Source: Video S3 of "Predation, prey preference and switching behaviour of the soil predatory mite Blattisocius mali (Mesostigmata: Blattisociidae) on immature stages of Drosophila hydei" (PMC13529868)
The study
The authors offer eggs, larvae and pupae of wild-strain D. hydei to adult female mites reared on flies or on acarid mites, and measure predation, egg laying, survival, prey preference and switching.

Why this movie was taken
It belongs to side observations of how mites and fly larvae behave towards each other in the cage. Females starved for 24 h were put singly into cages with first- or third-instar larvae; this film concerns a first-instar larva outside the larval aggregations. The mite's rearing diet is not stated. Single greyscale view, no fluorescent markers. The cage is a conical hole in a plexiglass plate (12 mm wide at the top, 5 mm at the bottom), with white filter paper as its floor and a glass coverslip on top. The film is described as the first minute of an encounter; no clock or scale bar is visible in the frames supplied.

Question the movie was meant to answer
How do the mite and a first-instar larva behave towards each other when they meet outside an aggregation?

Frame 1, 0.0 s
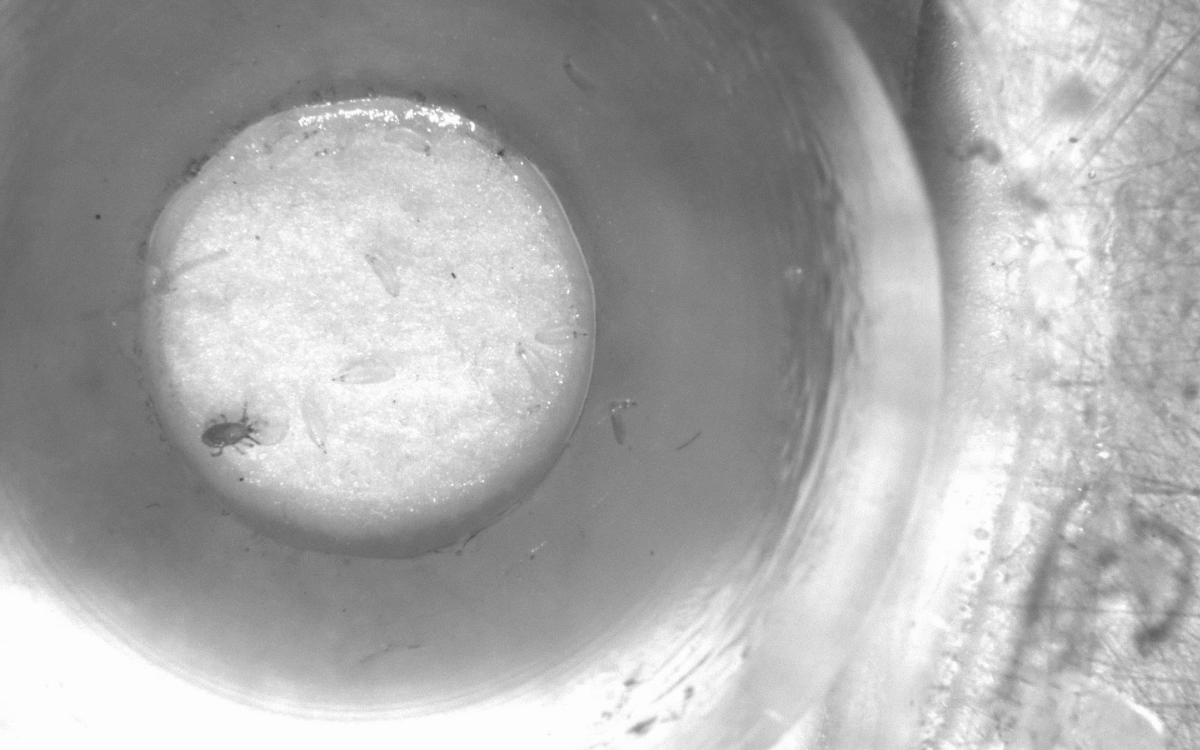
The system is a predator and its prey confined together: one adult female *Blattisocius mali*, starved for 24 h, and first-instar *Drosophila hydei* larvae. Mites of this group lack eyes and find prey by touch and chemical cues, using the first pair of legs largely as feelers; the chelicerae then grip and pierce the cuticle so that body fluids can be taken in. A young fly larva is legless and thin-skinned, crawls by waves of muscle contraction, and in *D. melanogaster* answers noxious touch by bending, rolling or speeding up. The film asks whether contact away from a larval group leads to attack and feeding, and whether the larva can break it off.

The encounter already seems to be under way. The mite, dark and sclerotised, stands near the edge of the paper floor with its legs spread, and one end lies against a pale, rounded body that is probably the target larva, bent or contracted. Several other translucent, slender larvae lie singly on the paper, each roughly as long as the mite's body or slightly longer, as expected for first instars. A single frame cannot show whether the chelicerae have pierced the prey, whether the mite is only probing it, or how the larva is reacting.

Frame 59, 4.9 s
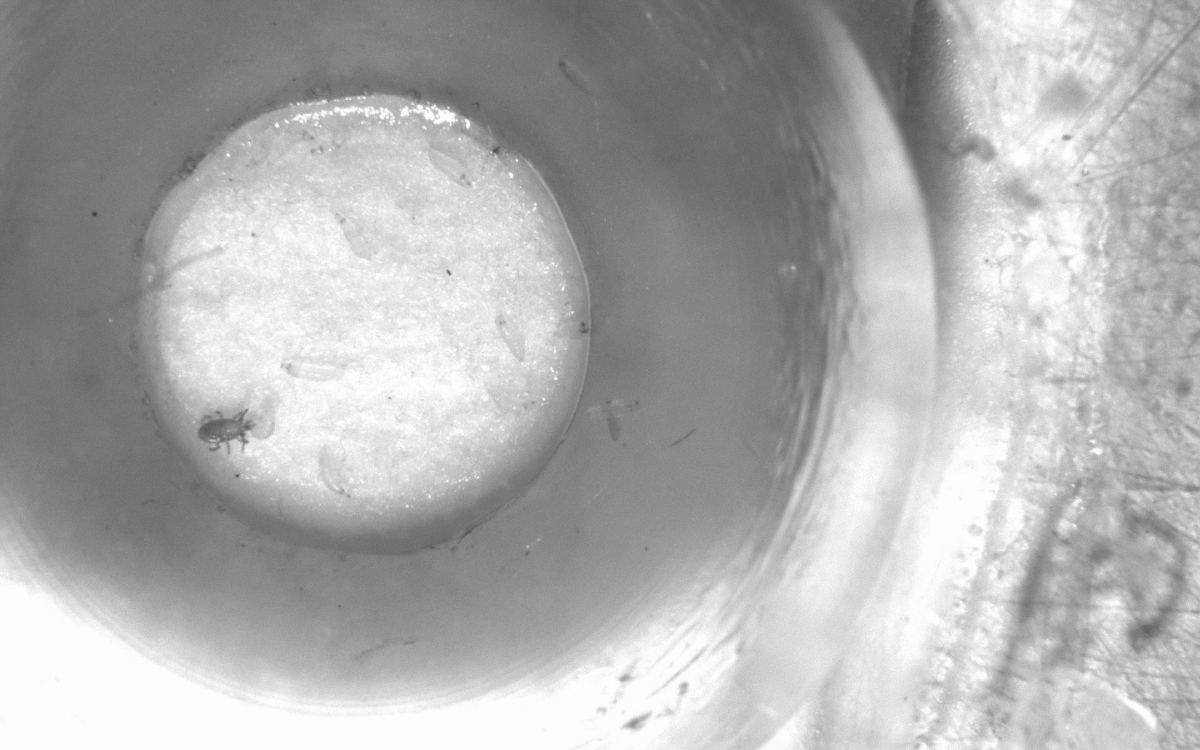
The mite is holding the larva, and the larva is struggling without getting free. Contact at the mite's front end lasts through these five seconds while the mite stays in place, which points to a grip, probably by the chelicerae, rather than brief probing. The pale body is now clearly a larva: it first stretches away from the mite as a tapering, fairly straight form, then from about 4 s bends sharply into a rounded curl against the mite's forelegs. One-sided contraction of the body-wall muscles would produce such a bend, as in the nociceptive response known from *D. melanogaster*, though no full roll is visible.

The free larvae supply a comparison. The one in mid-floor crawls most of a body length, so the captive's failure to move off probably reflects restraint rather than general sluggishness. None of the others visibly responds to the attack. Piercing and fluid uptake cannot be resolved.

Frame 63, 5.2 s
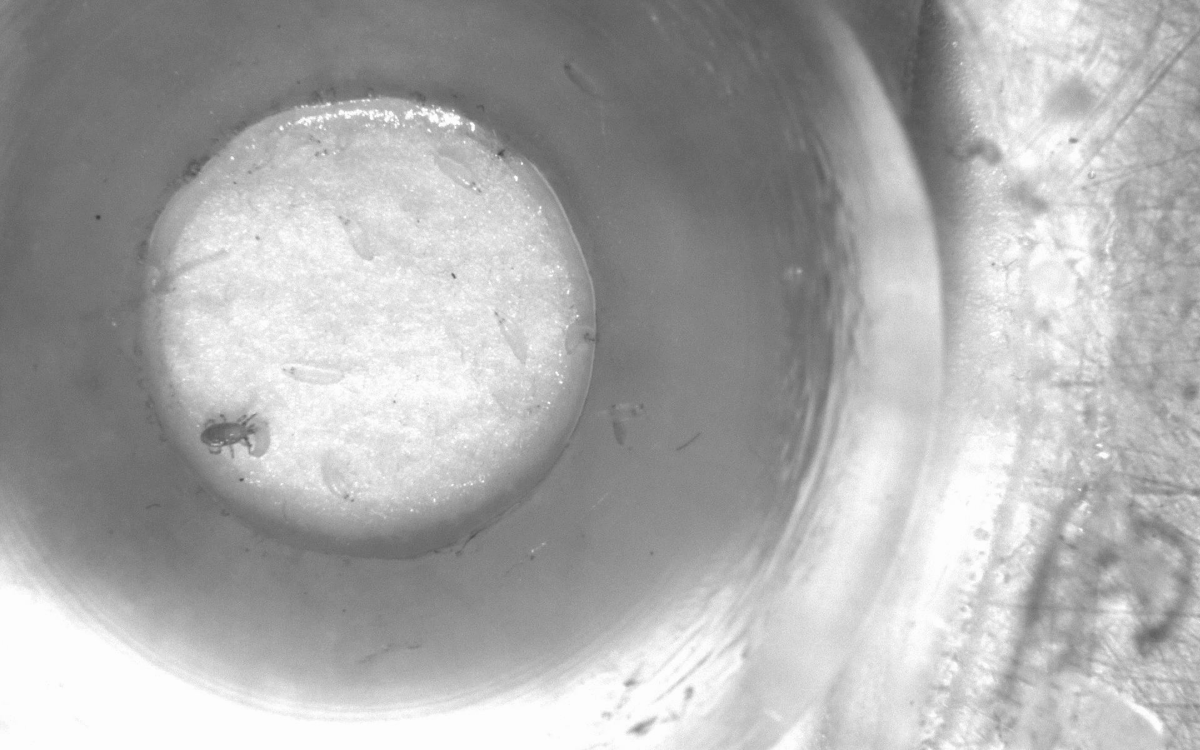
The larva is still struggling in the mite's hold, and its body shifts quickly without breaking contact. Within about 0.3 s the curl swings from one side of the mite's front end to the other and presses closer, forming a crescent across the mouthpart region and forelegs. The mite's body does not advance or retreat relative to the cage, because the small displacement is shared by the whole field.

A swing this fast fits active contraction of the larva's body-wall muscles around a held point, so the larva is neither paralysed nor exhausted. Some of the movement could instead come from the mite pulling or repositioning the prey with its chelicerae and forelegs, and the two cannot be separated here. The bending so far gives the larva no visible release. The free larvae on the paper change little in this short time, and there is still no visible evidence of piercing or fluid loss.

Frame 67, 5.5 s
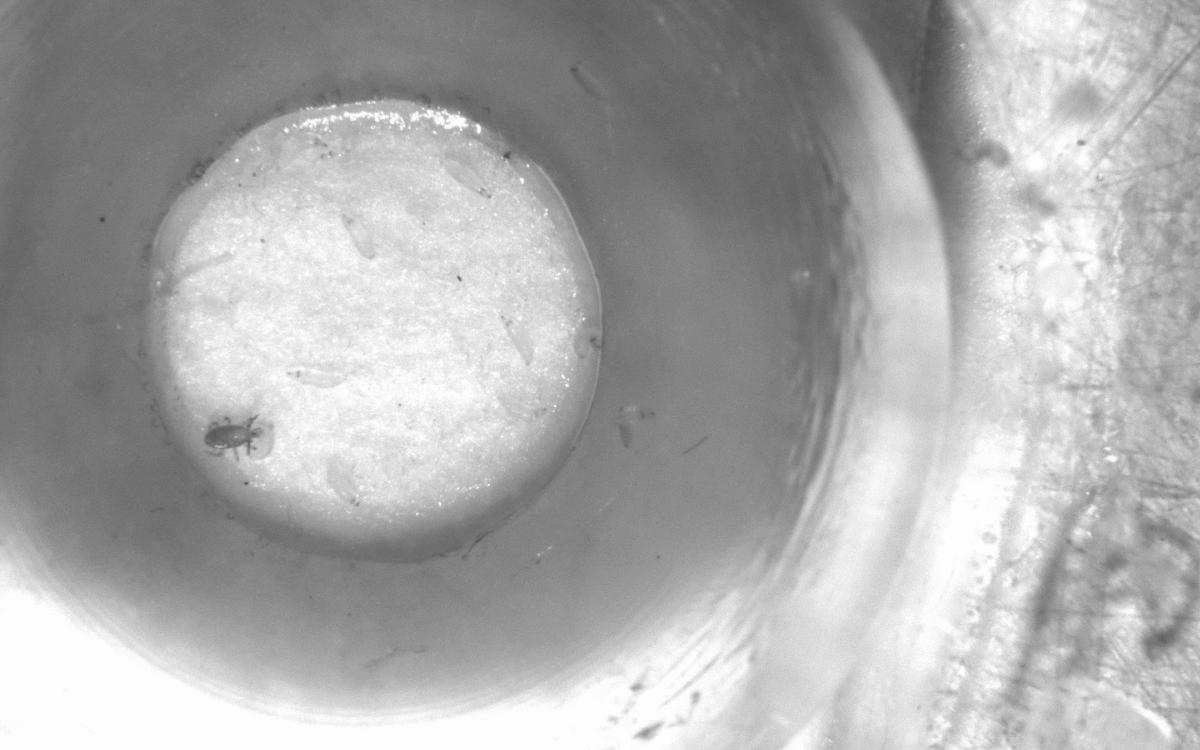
The mite keeps its hold and the larva stays tightly curled against its mouthparts and forelegs, with no clear progress toward feeding or escape. After the rapid swing just before, the crescent keeps roughly the same place and curvature for these 0.3 s. The mite neither walks nor drags its prey, since the small displacement is shared by the cage and everything in it.

A bend that persists after a fast swing would fit sustained contraction of the body-wall muscles on one side, though the mite's forelegs may also be pinning the larva in that posture. So short a pause does not indicate paralysis or exhaustion. The neighbouring free larvae also hold their positions on the paper, so stillness over this interval is not peculiar to the captive. Whether the chelicerae have pierced the cuticle remains unresolved.

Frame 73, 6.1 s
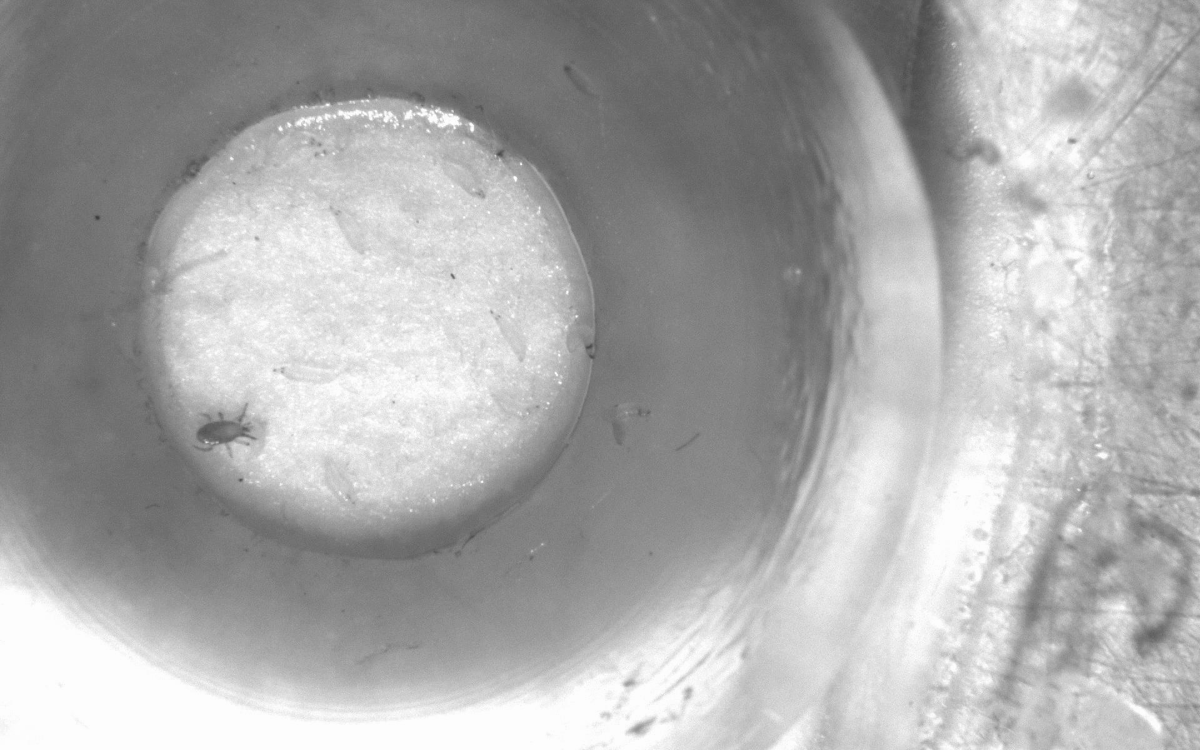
The mite keeps its hold while the larva begins to uncurl. Until about 5.7 s the pale crescent is folded tightly against the mouthparts and forelegs. By 6.1 s the same body is narrower and straighter and still lies across the front of the mite, its free end reaching past the forelegs. The mite spreads its forelegs and otherwise barely moves over the paper.

Relaxation of the body-wall muscles on the bent side, or contraction of those on the other, would open the curl in this way, so the larva is probably between bends and not yet worn out. A pull by the mite could also straighten it. Contact is unbroken as the shape changes, which fits a body fixed at one point, probably by the chelicerae.

The mid-floor larva lengthens slightly, mostly at one end, consistent with part of a crawling wave, and no free larva shows an obvious alarm response. Piercing or fluid loss remains unseen.

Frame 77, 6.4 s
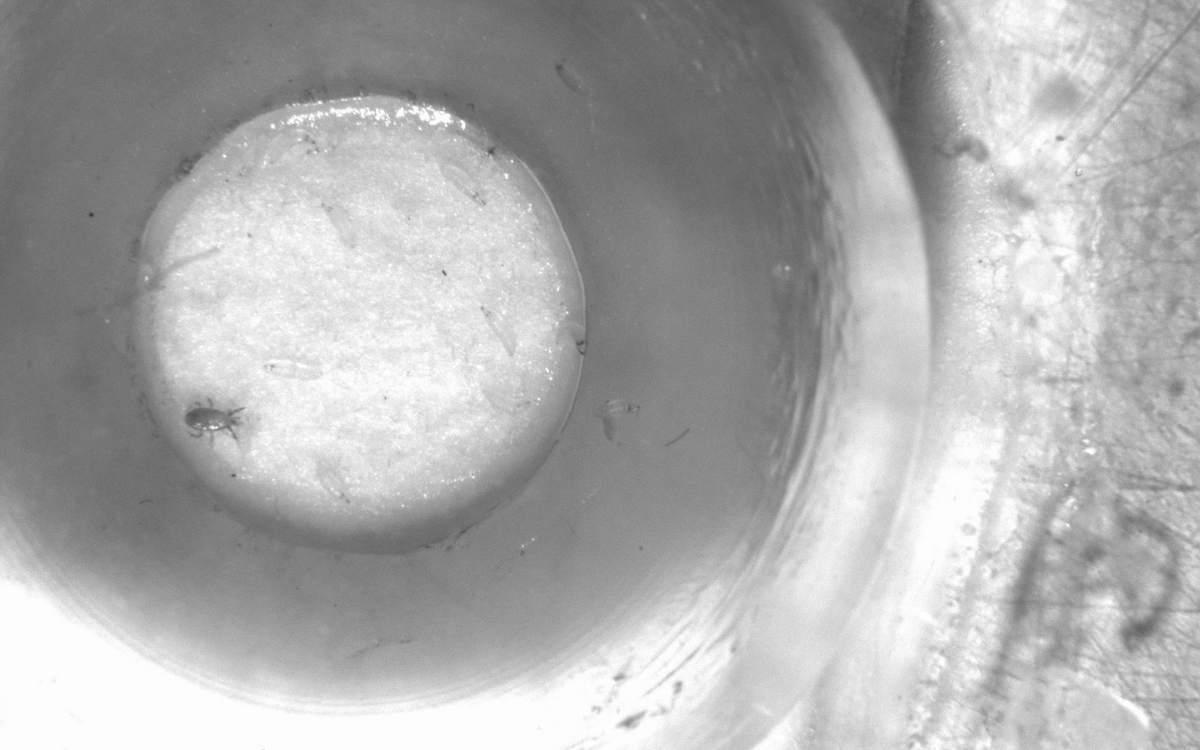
The mite still holds the larva, which now hangs almost straight from its mouthparts. The pale, slender body runs out past the forelegs on one side, and it stays with the mite as the mite shifts by about a fifth of its body length and turns slightly. Prey that follows so small a move fits a fixed grip. Turning on the spot while holding may change the mite's leverage on a larva about as long as itself, or the mite may simply be rocked by the larva's last bend.

The captive's straight posture has lasted only a fraction of a second, so it cannot be read as exhaustion.

The free mid-floor larva now shortens and thickens as its trailing end draws in while the leading end advances only slightly. Following the lengthening just before, this probably continues one crawling stride, driven by a wave of body-wall contraction. The larva is moving normally, with no visible alarm response.

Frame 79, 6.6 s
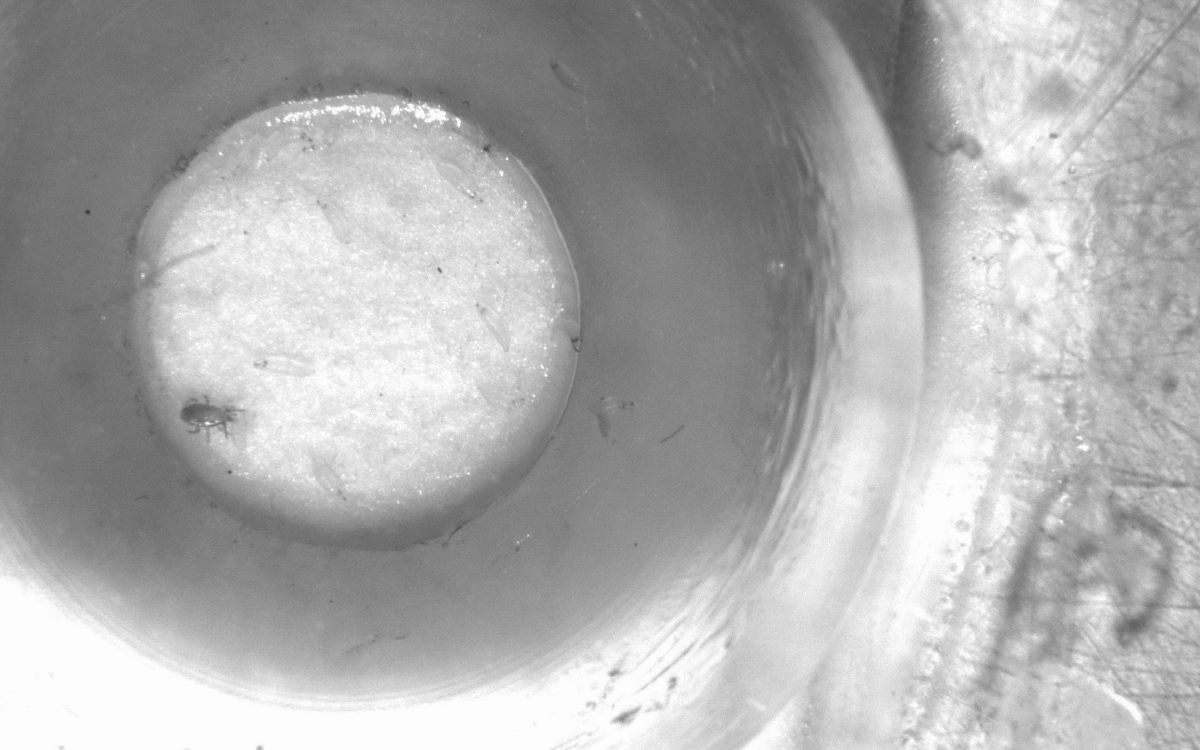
The mite stays on the spot with the larva stretched out from its mouthparts, and little changes in these 0.2 s. Its body displacement matches that of the whole cage, while the front legs change posture slightly beside the prey. The captive's slender outline still runs past the forelegs on one side, so the leg movements are more likely prey handling than a search. A short quiet spell like this could be a pause between bouts of bending. Feeding remains unseen.

The free mid-floor larva moves forward by a small fraction of its body length relative to the paper. Its leading end advances a little more than its trailing end, so the body re-extends slightly after the previous shortening. This supports the reading of an ordinary crawling stride, probably the forward-reaching phase after the rear was drawn in. The other free larvae show no clear response.

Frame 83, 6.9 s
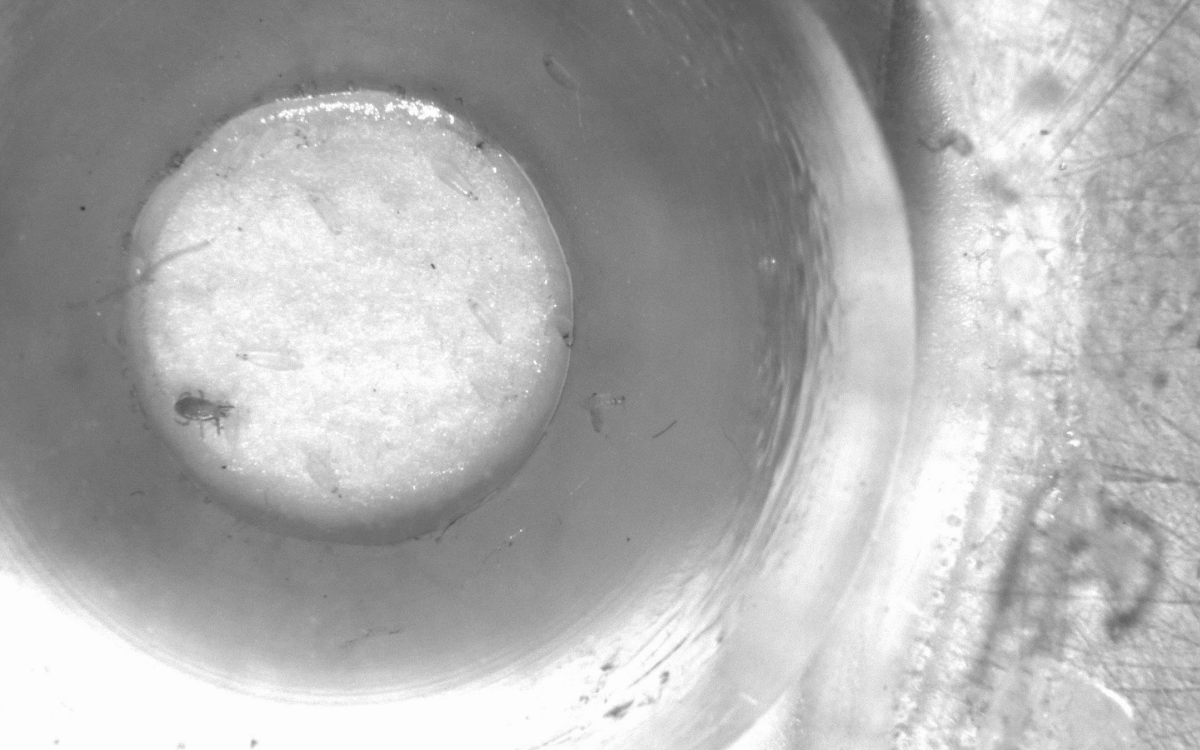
The mite keeps its place and its prey, making small leg adjustments but not walking. Its body moves only as far as the cage itself, its front legs look slightly more gathered, and the captive's faint, slender body still extends from the front end past the forelegs. The larva is not bending visibly at this moment, so neither animal gains ground.

The free mid-floor larva keeps crawling. Its leading end advances about a fifth of its body length over the paper, while its trailing end follows by roughly half that, so the body lengthens. This fits the forward-reaching part of a stride, with the rear still catching up. Its course brings its leading end to within about one mite body length of the predator, yet it neither turns nor recoils, and the mite does not turn toward it. Mites of this group lack eyes, so a larva not yet touched may go unnoticed even this close; a mite already holding prey may also ignore a second one.

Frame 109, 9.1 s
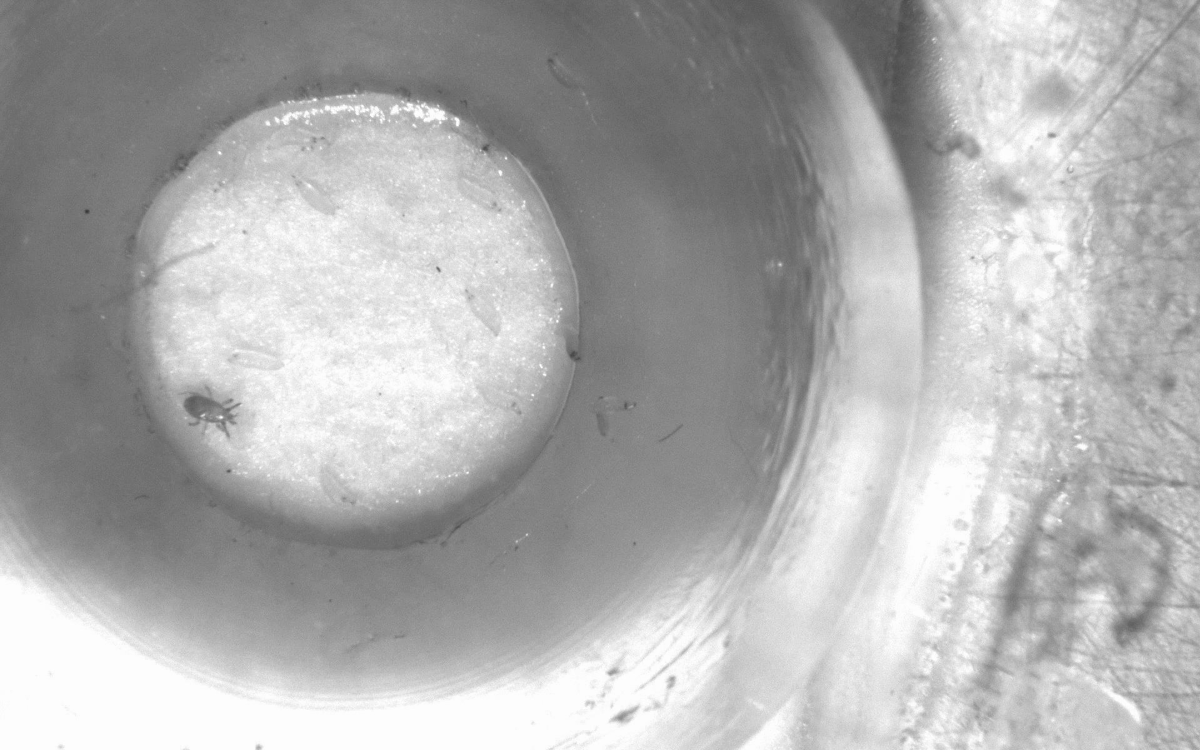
The mite very probably still holds its larva through this quieter spell, turning slightly on the spot and spreading its legs more widely with little net travel over the paper. The captive is hard to see, but a faint, slender outline running from the front end past the forelegs can be followed on and off through these two seconds, and no larva crawls away from the mite. The wide stance would brace the mite against a prey animal of its own length. The larva makes no large bend here, which could be a rest between struggles or effective pinning.

The mid-floor larva continues past the mite: its rear draws in about twice as far as its front advances, leaving it shorter, as in the catching-up part of a crawling stride. At least three other larvae also crawl, in different directions, so their movement looks like independent wandering rather than a shared flight from the predator.

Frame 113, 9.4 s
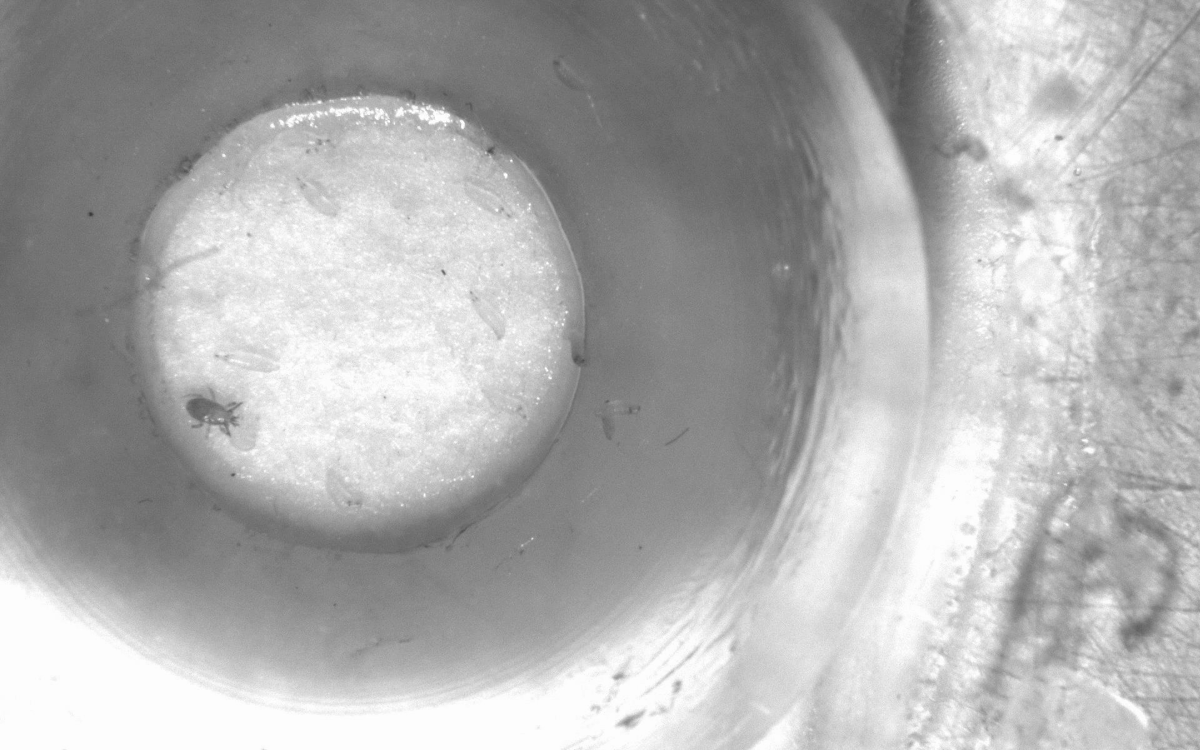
The larva struggles again in the mite's hold. Within about 0.3 s its pale body becomes broad and rounded against the mite's front end and forelegs, after being slender and faint, while the mite stays in place. No free larva crawled to that spot, so this is the same captive.

The short, rounded outline suggests that it has bent or contracted once more. That could reflect another one-sided contraction of the body wall around the held point, or the mite shifting it with chelicerae and forelegs. Contact this prolonged fits a maintained grip better than brief probing, but piercing and fluid uptake remain unseen.

The mid-floor larva again reaches forward, its front advancing about twice as far over the paper as its rear. It crawls past the mite, and neither animal visibly responds to the other.

